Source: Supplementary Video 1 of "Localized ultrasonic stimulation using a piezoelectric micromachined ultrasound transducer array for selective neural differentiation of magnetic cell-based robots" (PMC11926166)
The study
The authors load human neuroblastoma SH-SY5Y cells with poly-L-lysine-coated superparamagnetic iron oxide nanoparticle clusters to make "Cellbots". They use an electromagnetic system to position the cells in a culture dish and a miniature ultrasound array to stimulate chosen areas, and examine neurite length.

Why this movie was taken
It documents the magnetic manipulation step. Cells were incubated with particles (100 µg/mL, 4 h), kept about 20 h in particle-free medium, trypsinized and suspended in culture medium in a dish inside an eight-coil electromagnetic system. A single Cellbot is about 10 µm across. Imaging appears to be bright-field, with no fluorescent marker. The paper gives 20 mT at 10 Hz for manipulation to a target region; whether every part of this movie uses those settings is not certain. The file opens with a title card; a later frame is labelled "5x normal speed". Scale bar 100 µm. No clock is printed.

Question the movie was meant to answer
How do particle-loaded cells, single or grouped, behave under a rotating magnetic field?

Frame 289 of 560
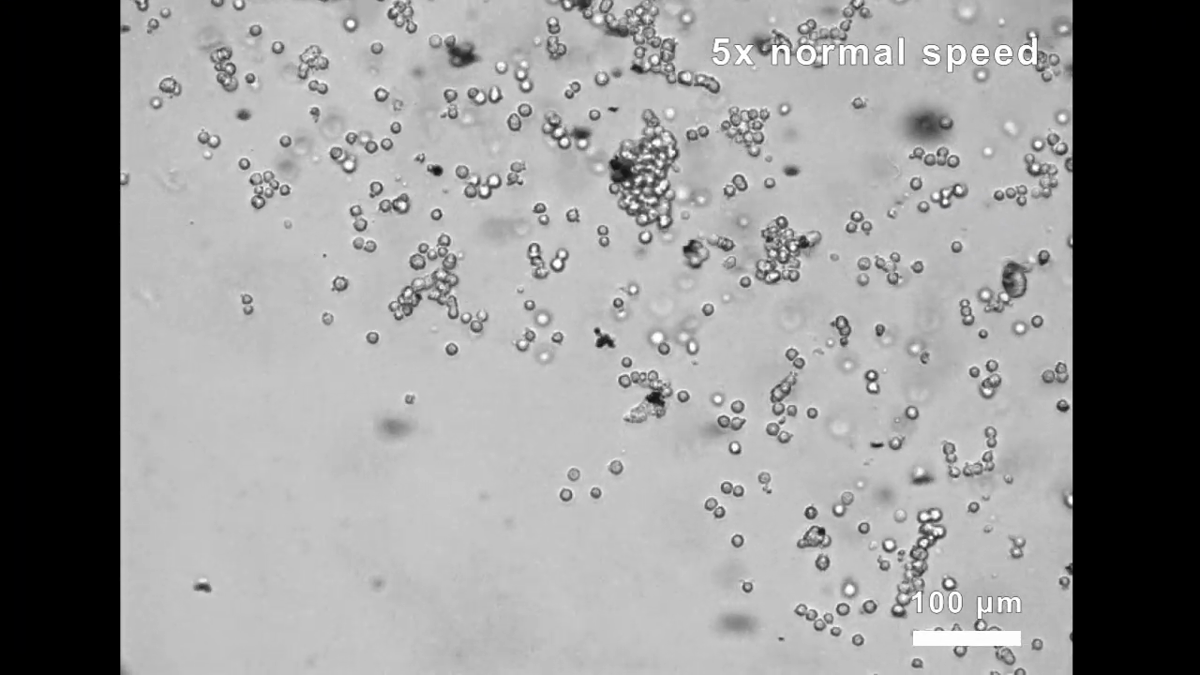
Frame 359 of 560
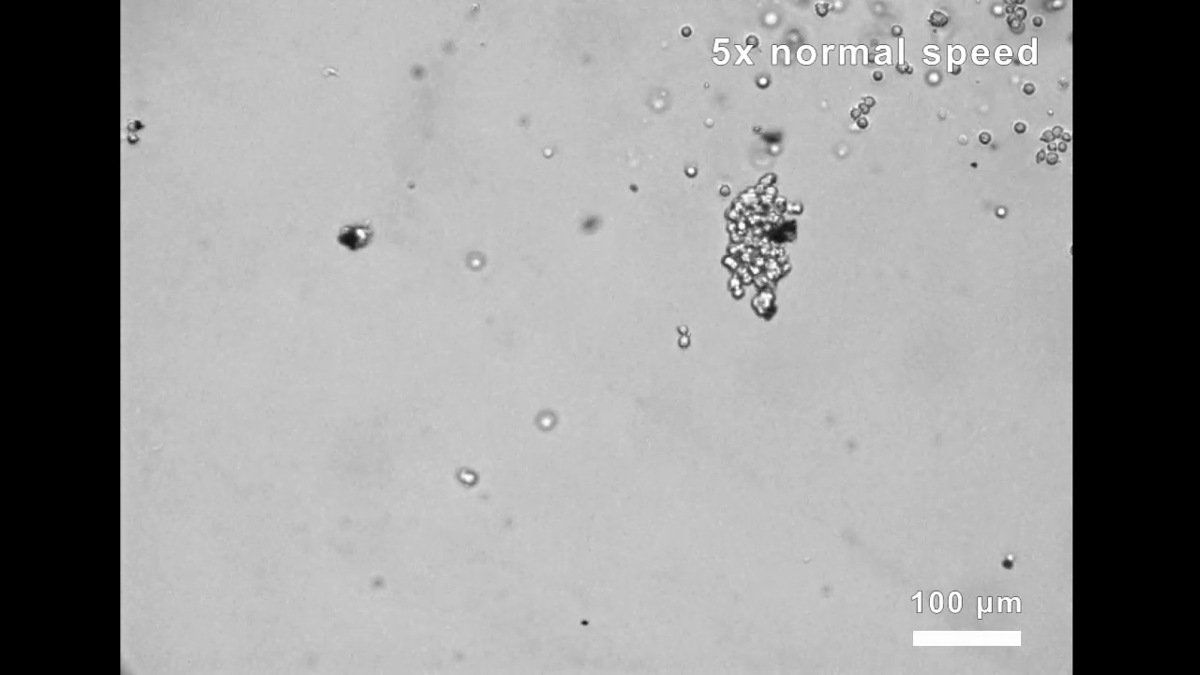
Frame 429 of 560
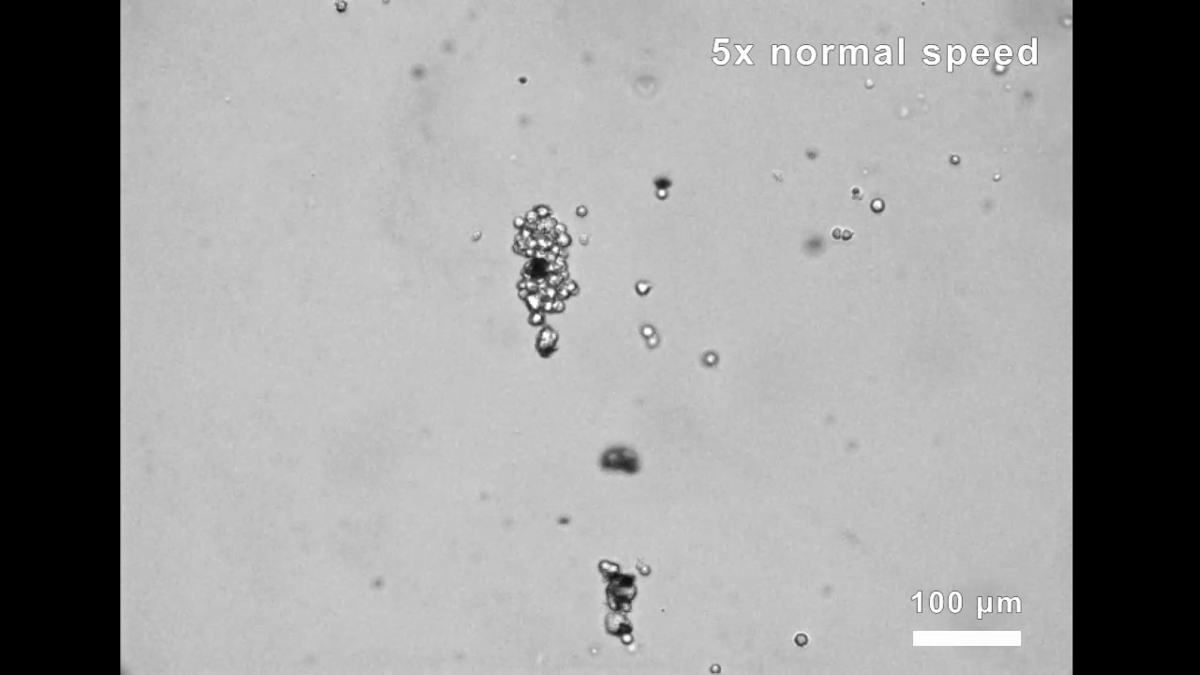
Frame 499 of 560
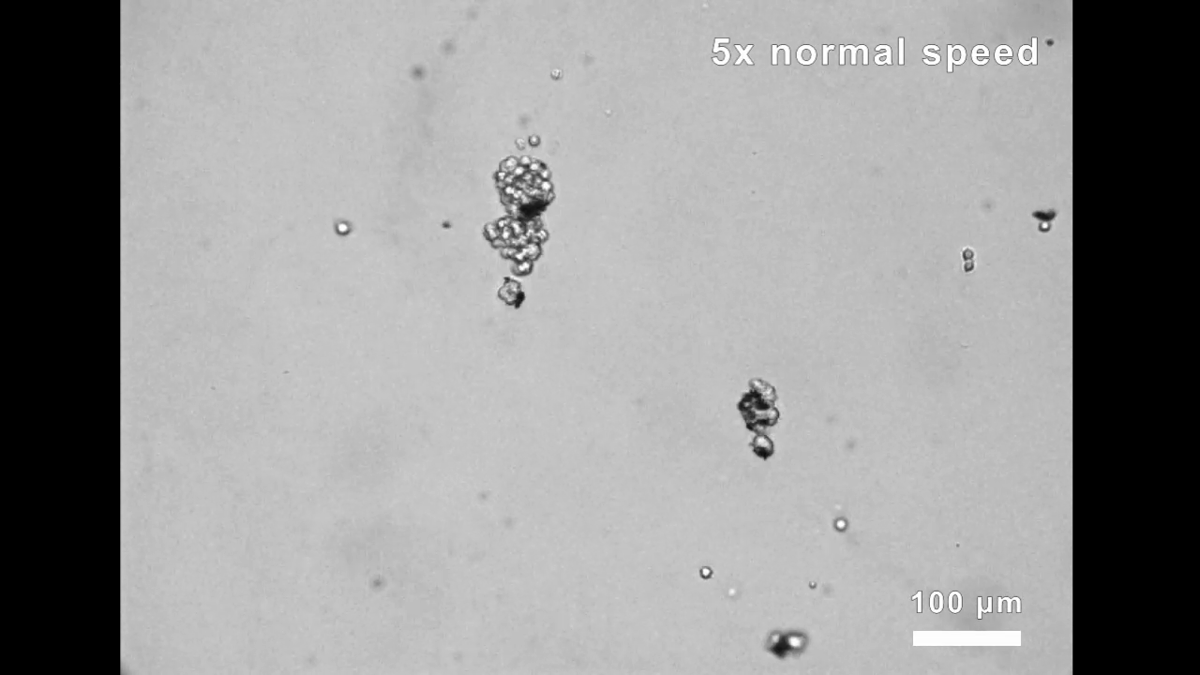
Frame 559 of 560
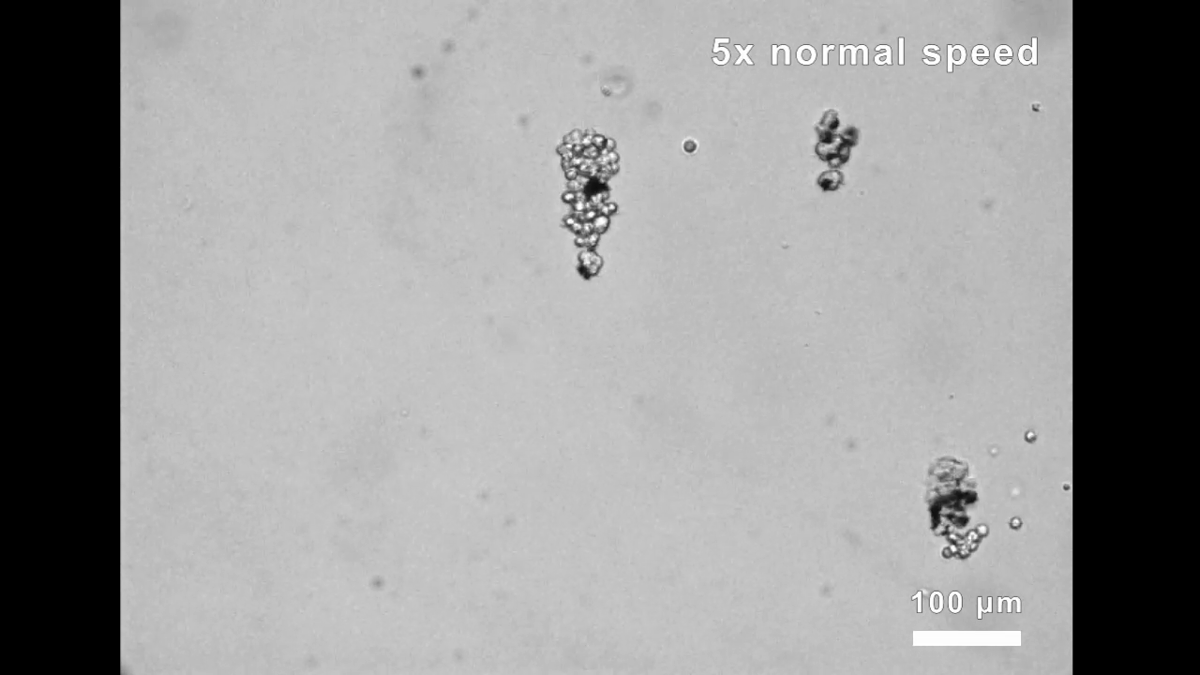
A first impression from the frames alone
A satellite lobe keeps pace through visible gaps, in the position where averaged dipole forces should repel it. Seen: after capture the lobe stays at the same end for the rest of the movie. Its neck thins (429), a gap opens (499), and it is close or touching again at 559, without being lost. The earlier notes favoured magnetic attraction. Established: for two dipoles turning together, the time-averaged force along the rotation axis is repulsive, and the lobe sits along that axis. Inference: steady attraction is therefore a poor explanation. A thin unseen tether (membrane strand, extracellular DNA or matrix), flow coupling between two co-rotating rollers, or matched rolling speeds fit better. A gap that opens and closes could be a balance between repulsion and a tether or flow. If no tether exists, this is a multi-part cell robot held together without contact.

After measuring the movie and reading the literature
Rolling cell clump keeps its lobe through gaps
One small iron-tipped group of cells, picked up by a larger rolling clump, stays at one end of it to the end of the movie although brief clear gaps of up to about 11 µm flicker open between them; stickiness is the simplest cause, but no link was seen or tested.

The cause is untested: no movie here stops the field, stains a link, cuts one, or images faster than the rotation. What follows concerns one lobe on one clump.

Iron-loaded cells rolled by a turning magnetic field gather into clumps. One small dark-capped group began as an independent roller. It touched the largest clump's dark patch on its trailing side at frames 301-302 and settled at the lower end by 305-307. From 341 to 560 its position relative to the clump did not drift (0.003±0.008 px/frame).

The gaps are real but brief. In 11 of 219 frames nothing above background joins lobe and clump; 10 of the 11 fall among the 76 frames 484-559, and none at 540-559. The widest are 9.4 and 11.1 µm at 510 and 520, and both are joined again one frame later. The longest empty run is two frames at strict cut-offs, four or five at loose ones. They are not hidden cells: a second cluster with a pale slit before its end lobe is bridged in 9 of 9 frames by the same measure. That cluster repeats the layout but not the open gap.

The interpretation is partly supported. The lobe lies near the rotation axis inferred from travel direction, where averaged dipole forces repel (established), so simple magnetic attraction is a poor account. Matched speed is also poor: all four free dark rollers tracked slip against the clump, and this lobe, when free, slipped 11.6 px/frame. After an empty gap it does not fall behind (-1.7±2.4 px, n = 11).

One measurement goes the other way. Just before capture, at 292-300, the unattached lobe kept pace behind the clump (-0.7±0.9 px/frame). Keeping pace without visible contact is therefore possible, at least in the rotation plane, and flow or magnetic binding stays open at about 17%.

The simplest reading is adhesion from the collision (about 70%). Gaps are larger when the clump's crooked tip is swung aside (19 vs 10 px, p = 0.004, frames not independent), and a dark nub on the lobe often makes the join. Whether a stretchy strand survives each gap or contact is simply renewed cannot be decided. Cell tethers of this length and strength are known from neutrophils.

The paper prints this lobe in Fig. 7b without comment; its 120 s panel shows what looks like the same clump with a lobe on a drawn-out cell chain, which fits adhesion. This is a modest, single case of cell stickiness in a magnetic clump. A contact-free multi-part robot is not shown.

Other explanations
1. Matched rolling speed alone (about 5%). For: one field drives both. Against: 4 of 4 tracked rollers slip; the same lobe slipped 11.6±0.5 px/frame at 275-291.
2. Non-contact flow or magnetic binding (about 17%). For: no slip in x at 292-300 while unattached, with closing in y at 4.3 px/frame; gaps are optically empty. Against: that was on the trailing side, in the rotation plane where dipoles attract, and it ended in contact; at the axial end gaps are brief. Off-centre or multipole moments in the clump could still attract and are not excluded.
3. Out-of-focus cell bridging every gap (about 4%). For: would mimic a gap. Against: 11 of 219 frames at background while the control bridge reads 25-46.
4. Contact renewed each turn, no strand (about 35%; part of the adhesion total). For: most frames are joined and a dark nub often makes the join. Against: recovery from 9-11 µm within one frame is somewhat easier with an elastic link. Not separable here.
5. Segmentation or compression artefact (about 4%). For: small gaps depend on threshold. Against: 510 and 520 are plain by eye.

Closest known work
Nearest: PMC11926166 (source, opened): Fig. 7b shows this clump and lobe without comment. What is left as new is only the description of the flickering gap and of retention, in one lobe.
PMC4928115 (passages opened): load-bearing neutrophil tethers 2-30 µm long. Same: thin links hold a rolling cell across a clear gap. Differs: cell to wall, selectins, shear flow, no magnet.
PMC8020797 (passages opened): self-assembled magnetic doublet rollers. Same: rollers travelling joined. Differs: synthetic beads in contact.
PMC7615227 (passages opened): particle-loaded stromal cells steered by a rotating field. Differs: swarm dispersion, no satellite or tether in the passages read.
PMC9321327 (abstract only): two-sphere 'snowman' rollers. Differs: permanently joined.
No paper on a lobe retained through flickering gaps was found; open papers only.

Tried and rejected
The earlier statement that gaps never exceed two frames was threshold-bound; a sweep gives 2 to 5 frames. The earlier pre-capture lag of 7.4 px/frame averaged two phases: 11.6±0.5 at 275-291 and -0.7±0.9 at 292-300. A 9 pN force computed from it is kept only as an order of magnitude. A fixed-disc distance saturated at 18 px. Rotation spectra do not beat the null for the lobe in individual windows and sampling is below the field rate, so co-rotation or tether twisting is untested. Offset slopes for 500-535 and 519-533 are dominated by swings. The 527-544 quiet period is too short and too often joined to test drift with a steady gap. The background test cannot exclude a sub-micrometre strand.

